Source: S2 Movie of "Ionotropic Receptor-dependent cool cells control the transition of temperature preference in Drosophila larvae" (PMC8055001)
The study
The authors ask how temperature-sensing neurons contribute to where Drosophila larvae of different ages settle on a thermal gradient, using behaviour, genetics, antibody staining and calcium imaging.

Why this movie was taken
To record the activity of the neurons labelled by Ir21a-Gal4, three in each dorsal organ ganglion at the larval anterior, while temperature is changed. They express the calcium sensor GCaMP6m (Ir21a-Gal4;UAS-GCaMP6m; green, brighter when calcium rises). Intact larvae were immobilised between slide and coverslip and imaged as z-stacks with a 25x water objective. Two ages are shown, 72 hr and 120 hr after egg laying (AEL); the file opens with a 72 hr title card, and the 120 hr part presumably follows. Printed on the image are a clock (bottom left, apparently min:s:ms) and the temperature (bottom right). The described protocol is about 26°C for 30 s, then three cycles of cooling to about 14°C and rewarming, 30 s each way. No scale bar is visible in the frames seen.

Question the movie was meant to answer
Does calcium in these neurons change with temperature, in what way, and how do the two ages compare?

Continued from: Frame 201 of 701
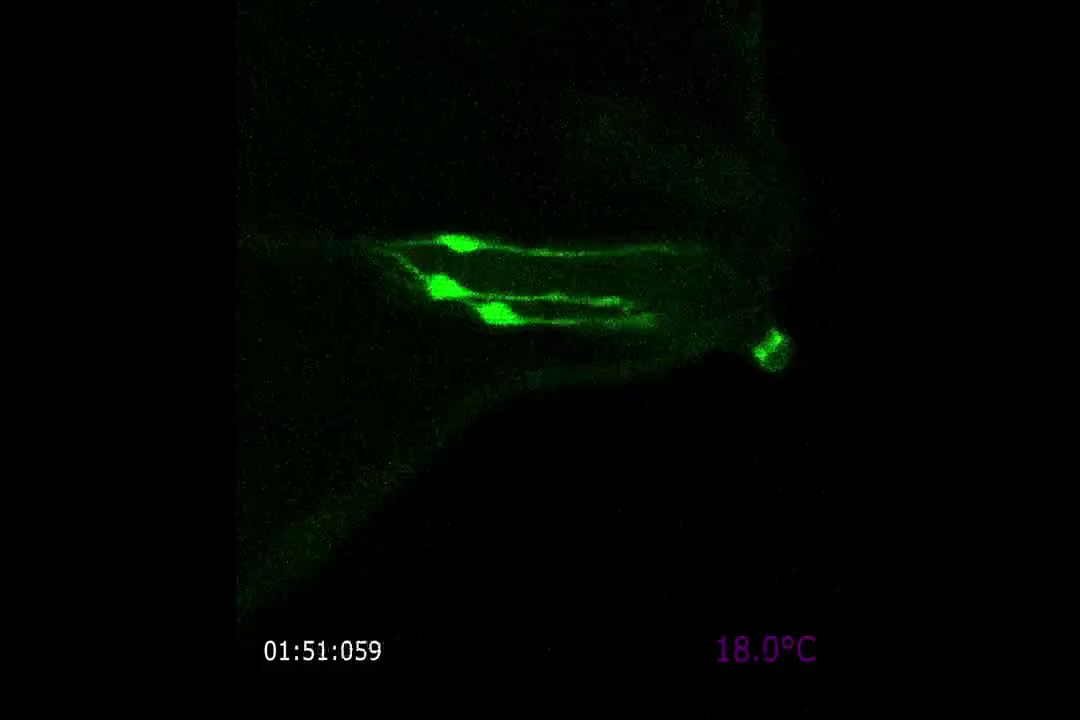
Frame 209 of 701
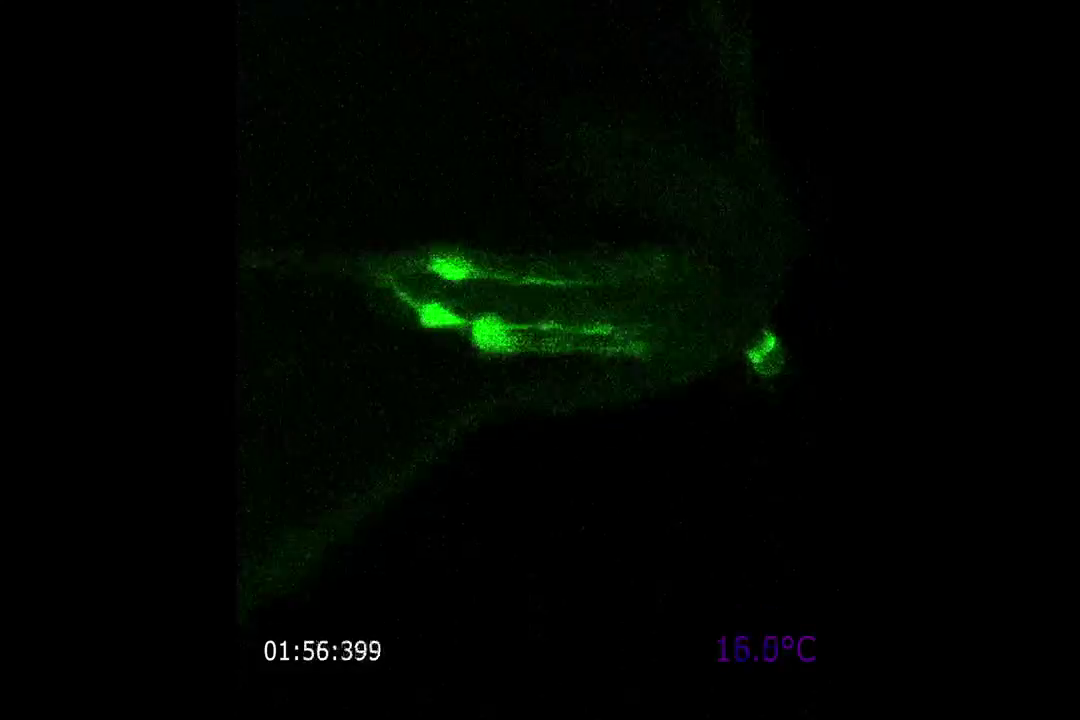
The Ir21a-Gal4 neurons stay excited deep into the second cooling. GCaMP6m remains near saturation in all three cell bodies as temperature falls from 18.0 to about 16.0°C, repeating cycle one's sustained response with no visible fatigue. Calcium entry therefore probably still balances removal. Temperature is still falling at nearly 0.4°C per second, so the plateau could reflect either the cold itself or the continued cooling.

The head keeps deforming. The ganglion drifts back sideways with the nearby body edge, while the two neighbouring cell bodies separate and then close up again, probably as muscle or tissue tension changes. The forward dendrites lose sharpness and the third neuron's cell body looks broader, but defocus or motion during the z-stack explains this better than swelling or calcium loss.

The tip structure shifts sideways too, then returns while the neurons keep drifting; it is more mobile than I implied, but still not tightly coupled to their dendrites.

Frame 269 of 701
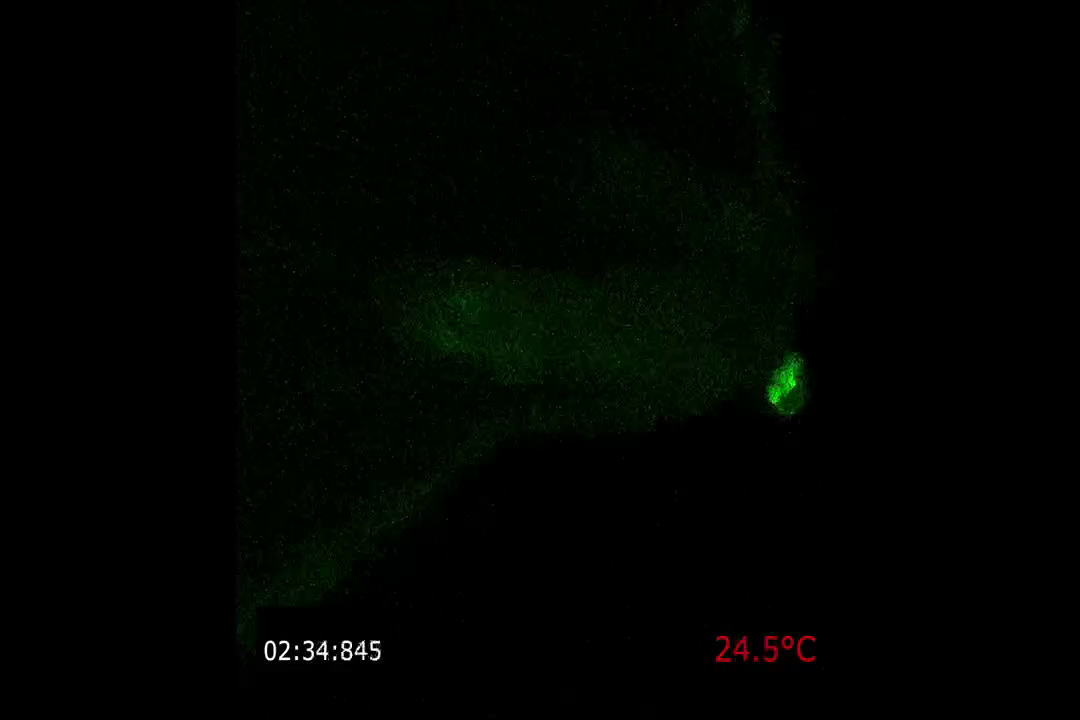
Rewarming switches the Ir21a-Gal4 neurons off a second time. GCaMP6m is still near saturation in all three cell bodies at 15.0°C, has clearly begun to fall by 17.5°C (129 s), is mostly gone at 20.0°C six seconds later, and sinks to a floor below the first warm baseline by 25.5°C. The dendrites fade with the cell bodies while the surrounding tissue does not, so this is mainly real calcium loss: the cold-evoked current probably closes and pumps and exchangers clear the cell. Again the cells are dim on warming at temperatures where two were bright on cooling, so the dependence on direction repeats.

The third neuron fades together with its neighbours. This does not argue against its colder activation temperature, because all three switch off below the temperature at which each switched on; warming seems to silence the whole trio whatever their thresholds for cooling.

The drop to 24.5°C begins the third cooling, with no response yet, although at 24.5°C in the first cycle two cells were already bright. The ganglion blurs as the tip structure brightens, in step with each reversal to cooling, so a thermal focal shift is likely and could hide a weak early rise.

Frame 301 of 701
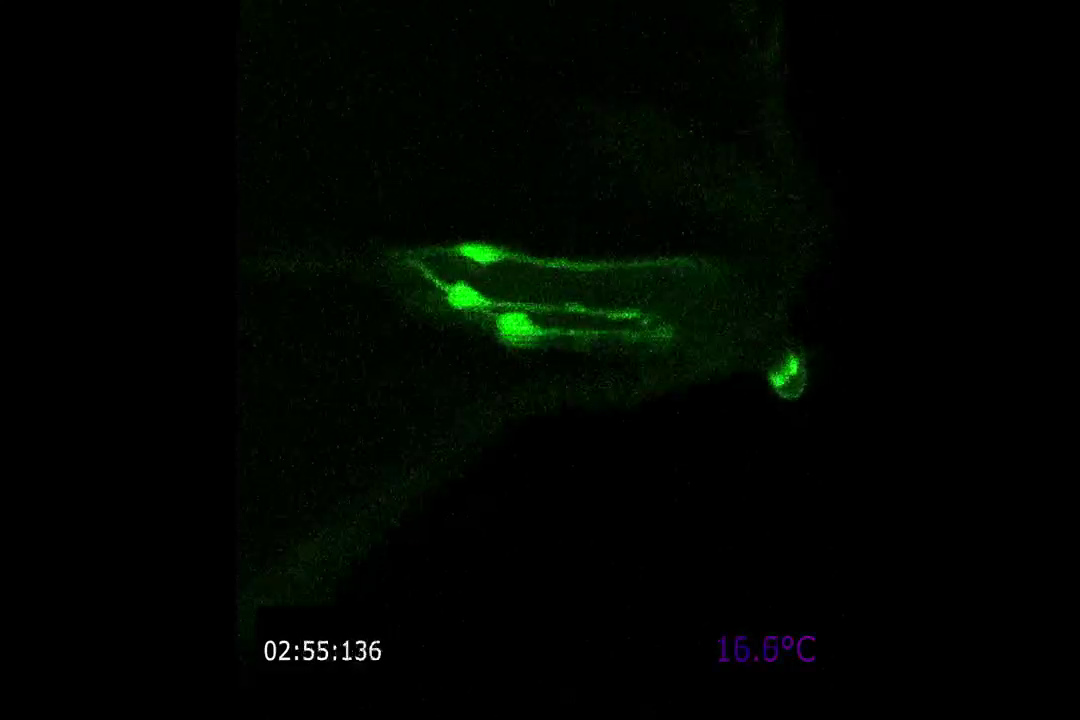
Cooling excites the Ir21a-Gal4 neurons a third time, so calcium entry can still be switched on after two full cycles, but onset has moved colder again. GCaMP6m stays dim at 22.5°C; by 21.5°C (162 s) one cell body and the converging axons have begun to brighten, and two cells are clearly lit by 21.0°C (164 s), some 11 to 13 s after cooling began. The first two cells have thus started at about 25, 22.5 and 21.5°C in successive cycles, more than the 1°C timing uncertainty. Accumulating adaptation is a likely cause; a drifting offset between thermometer and tissue, or the blurred warm-phase focus, could contribute. The thin axon leading to the second cell shows before its soma does, perhaps because a small volume fills faster with voltage-gated calcium entry.

The third neuron lags again: it is faint at 19.5°C and bright with its dendrite at 19.0°C (169 s), about 5 s after its neighbours. The ganglion hardly moves and they stay sharp, so focus is an unlikely cause. Its onset has held near 19 to 20°C in all three cycles while that of its neighbours has moved, so a separate, steadier activation temperature fits better than a fixed delay, as expected if it is the B-type cell.

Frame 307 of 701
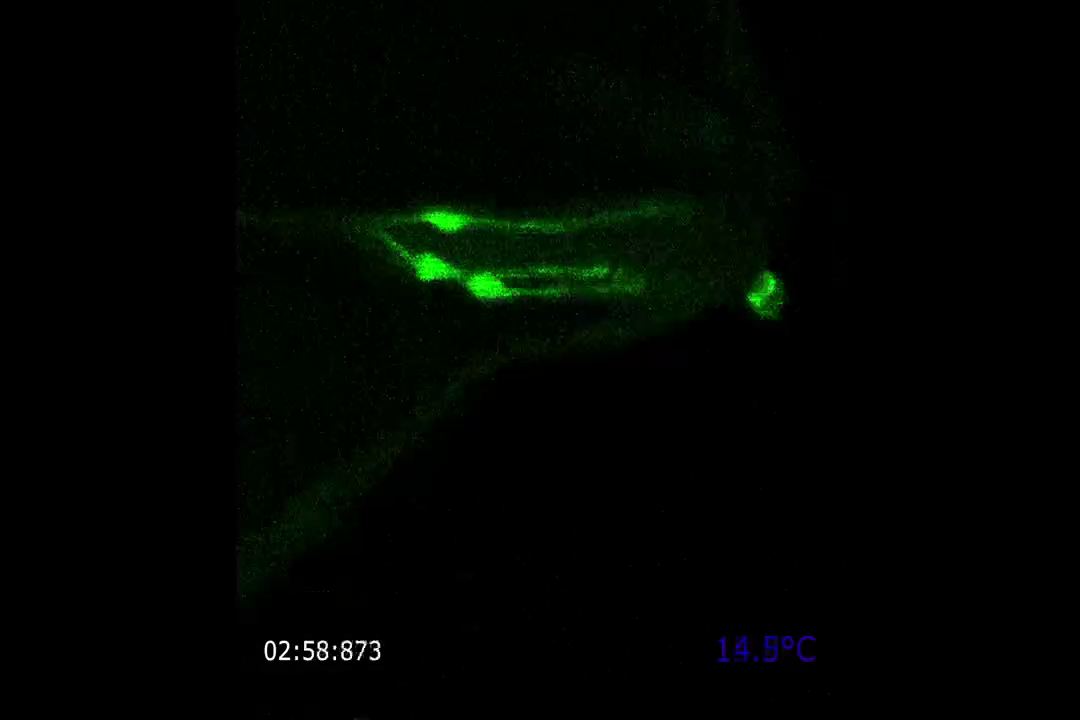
The Ir21a-Gal4 neurons stay strongly excited to the cold end of the third cycle. GCaMP6m remains near saturation in all three cell bodies as temperature falls from 16.5 to 14.5°C, so a third cold exposure brings no visible fatigue or silencing, and calcium entry probably still matches removal. The lowest cell body looks a little smaller, but this could be focus or tissue deformation as easily as a slight calcium loss, which near-saturation would partly hide.

The head also moves, probably by muscle contraction: the ganglion drifts one way, then swings back the other way with the nearby body edge while its cells keep nearly the same arrangement. In that last swing the tip structure shifts sideways almost as far, so loose coupling is weaker evidence against sensory endings than I made it. It briefly appears as a cluster of spots, then compact again, which might be cuticular pegs of another sense organ, such as the terminal organ, tilting through the focal volume.

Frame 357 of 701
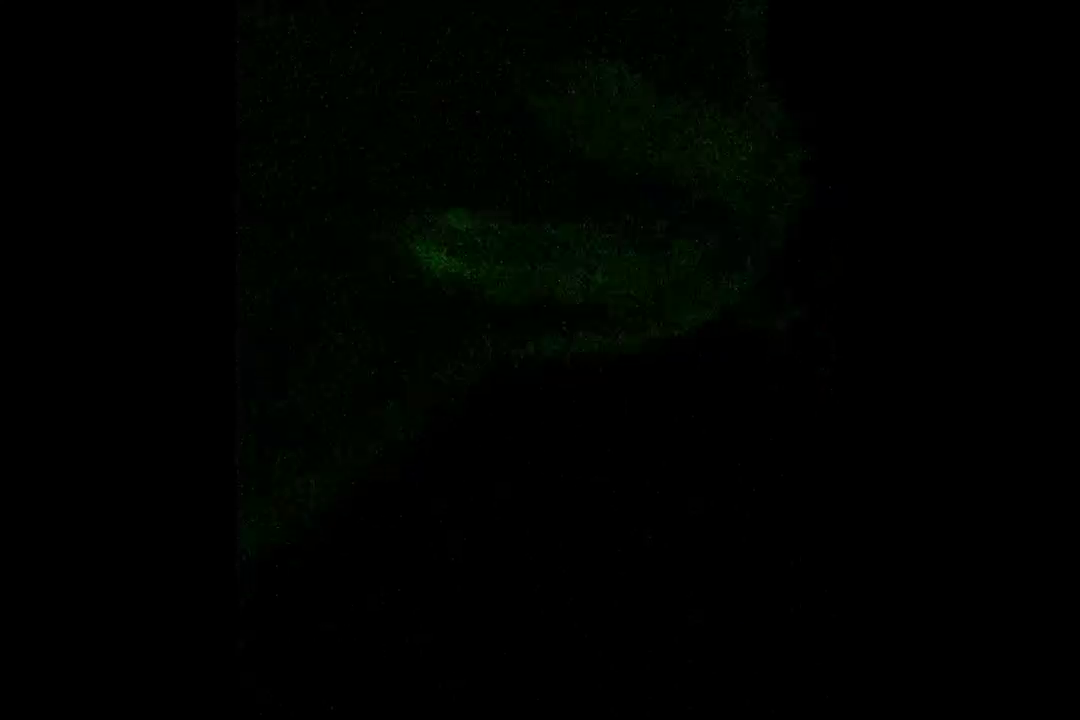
Rewarming switches the Ir21a-Gal4 neurons off a third time. All three cell bodies are still near saturation at 15°C (3:03), have lost most of their GCaMP6m signal by 18.0°C (3:10.6), and are below their starting warm level by 20.0°C. At 18.0°C some dendrites remain crisp while the cell bodies dim together, so this is real calcium loss rather than defocus: the cold-evoked current has probably shut down while pumps and exchangers clear the cell.

The cells thus fall silent while still colder than the 21.0–21.5°C at which the first two switched on in this cycle, so warming itself probably suppresses them. A thermometer lagging the tissue could mimic this effect. Shutdown has also come at slightly colder readings each time, reaching a similar dimness near 19, 18 and 17°C, in the same direction as the drift in onset. A shared cause is therefore possible, either growing adaptation or a slowly changing offset between tissue and thermometer.

The final darkening says nothing about calcium: clock, temperature and tip structure vanish too, probably a fade-out ending the 72 hr recording.

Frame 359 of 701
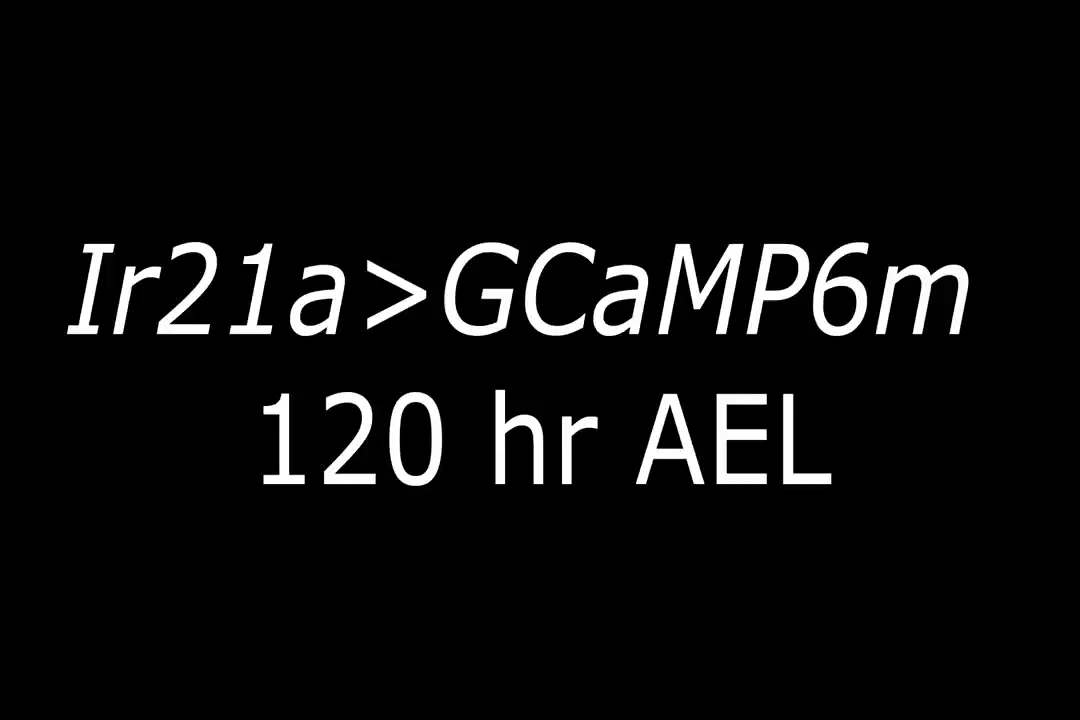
The Ir21a-Gal4 neurons are out of view: the 120 hr title card, with the same genotype, replaces the 72 hr recording. This confirms that the last darkening was an editing fade, not a loss of calcium.

The 72 hr larva sets the comparison: low calcium when warm, near-saturated responses in three cells on each cooling, first-cell onset moving from about 25 to 22.5 to 21.5°C over the three cycles, a third cell joining near 19 to 20°C, and shutdown on rewarming while still cold. If the sensory machinery is unchanged by 120 hr, late third-instar cells should repeat this pattern, including the drift. A colder first onset, a smaller rise or fewer responding cells would instead suggest altered Ir receptors, excitability or calcium handling. A similar response would make a downstream change more likely as the cause of any behavioural shift, though saturation could hide differences in peak size.

The 120 hr larva is probably a different animal, so onset, timing and reversibility will compare better than raw brightness, and one larva per age cannot show how much individuals vary.

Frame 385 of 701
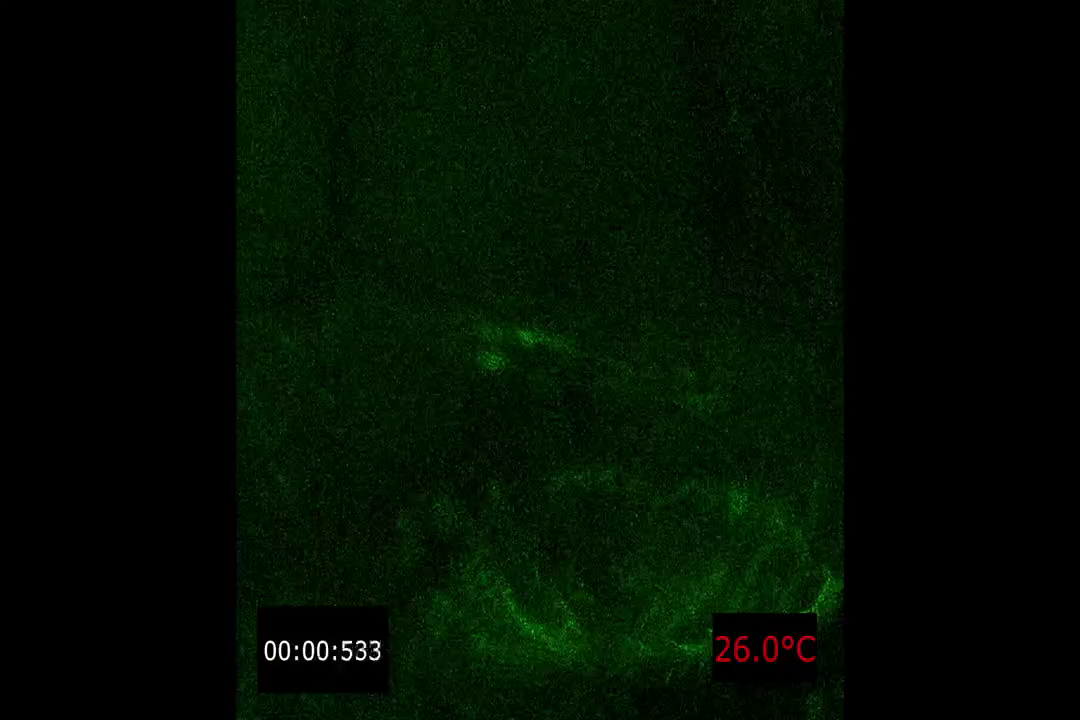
At the warm start of the 120 hr recording (26.0°C, half a second in), the Ir21a-Gal4 neurons hold only a weak GCaMP6m signal, so older cells also begin with little calcium in the warmth, as expected if cooling drives them. One image cannot show whether this is a steady level. Two small patches close together, with a fainter one beside them, are probably the three cell bodies of one dorsal organ ganglion. A short streak runs forward from the most anterior of them, probably its dendrite. Weaker spots further forward could be the swollen endings of these dendrites, or belong to the other ganglion or to unrelated tissue.

The curved glow elsewhere in the head is probably autofluorescent cuticle or mouthparts. It is about as bright as the neurons, and the image is grainy, so basal sensor fluorescence, tonic activity and background cannot be separated. Cooling should reveal which structures are responsive neurons. The onset can then be compared with the 72 hr series of about 25, 22.5 and 21.5°C, best cycle by cycle.

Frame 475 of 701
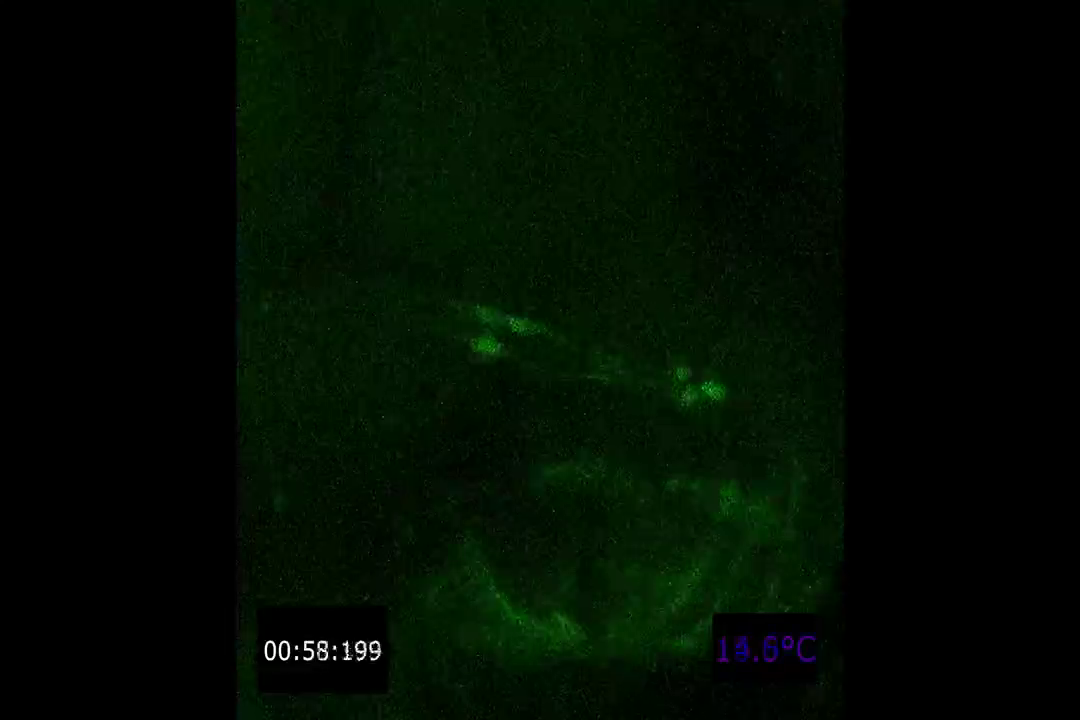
Cooling excites the Ir21a-Gal4 neurons of the 120 hr larva too, and as promptly as at 72 hr. Their first weak GCaMP6m signal fades within about 7 s at a constant 26.0°C, and the cells stay nearly dark to 28.8 s. The 72 hr cells also dimmed slightly in their warm hold, so calcium left from a cooler temperature before recording is plausible. Two cells then reappear faintly by 31.0 s, as cooling begins, and are bright by 33.6 s at 25.0°C, within about 1°C of the first onset at 72 hr.

Thin processes join the cell bodies to a second, forward cluster, so this cluster is probably the swollen dendritic endings of the same cells. A third cell body, the most anterior, lights up only at 21.5°C (41.6 s), and its ending by about 19°C. Its place and its delay of 8 to 10 s match the lagging, probably B-type, cell at 72 hr.

Calcium remains raised to about 15°C. The brightest of the first two cell bodies weakens by a fifth of its rise between 20 and 15°C while the third holds steady, a hint of adaptation in the first pair, though focus, which shifts among the endings, could contribute. The signal is dimmer than at 72 hr, but depth and sensor expression are not matched.

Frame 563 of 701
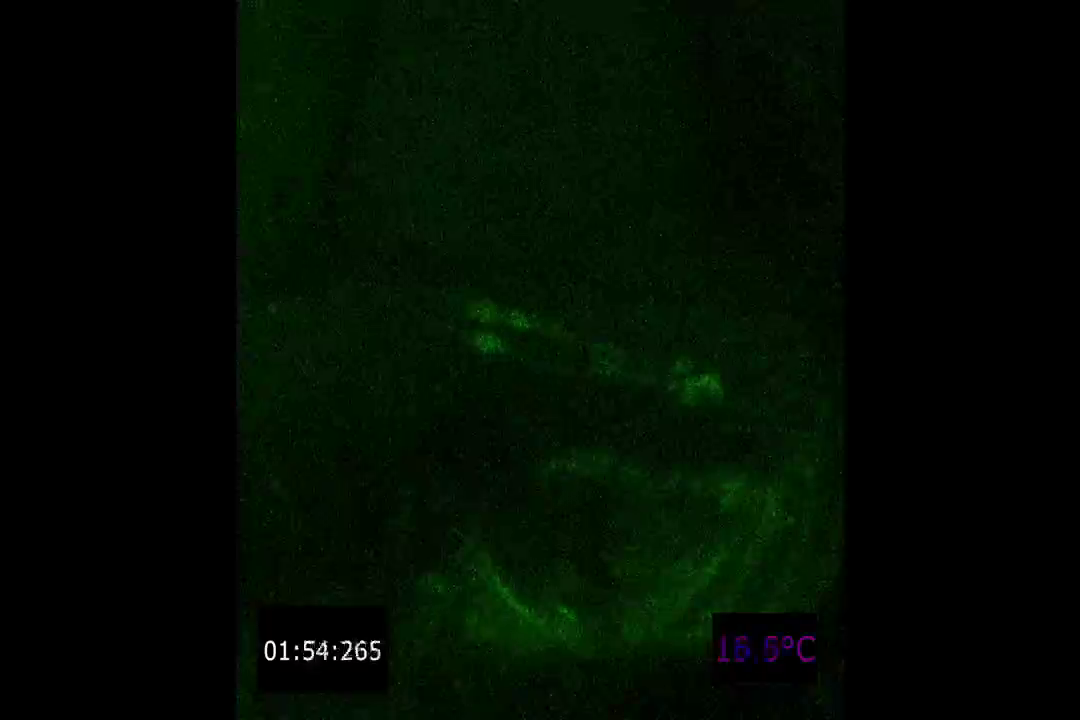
The Ir21a-Gal4 neurons of the 120 hr larva switch off in the warmth and come back on with the second cooling, so the cold response is reversible and repeatable at this age too. This first shutdown is slower than at 72 hr. GCaMP6m is still clear at both ends of the cells at about 20.5°C on rewarming (77 s) and visible at 23.0°C, where the younger cells were at or below their starting level; it is nearly gone by 91 s. The most anterior, probably B-type, cell and its ending outlast the other two. Slower calcium clearance, a longer-lasting cold current or thermal lag in a larger body could each explain this, and one animal cannot show it is an age effect.

Early in rewarming the probable dendritic endings brighten while the cell bodies do not, and their processes sharpen, which points to focus and makes small changes hard to read as adaptation.

All three cell bodies reappear together at 23.5°C (98.8 s), about 2°C colder than the first onset, a delay much like that of the 72 hr larva. The response is sustained to about 16.5°C, but the brightest cell body rises only about two thirds as far as before while the anterior one reaches nearly its earlier level, so mild fatigue or a focus shift is possible. The third ending remains faint.

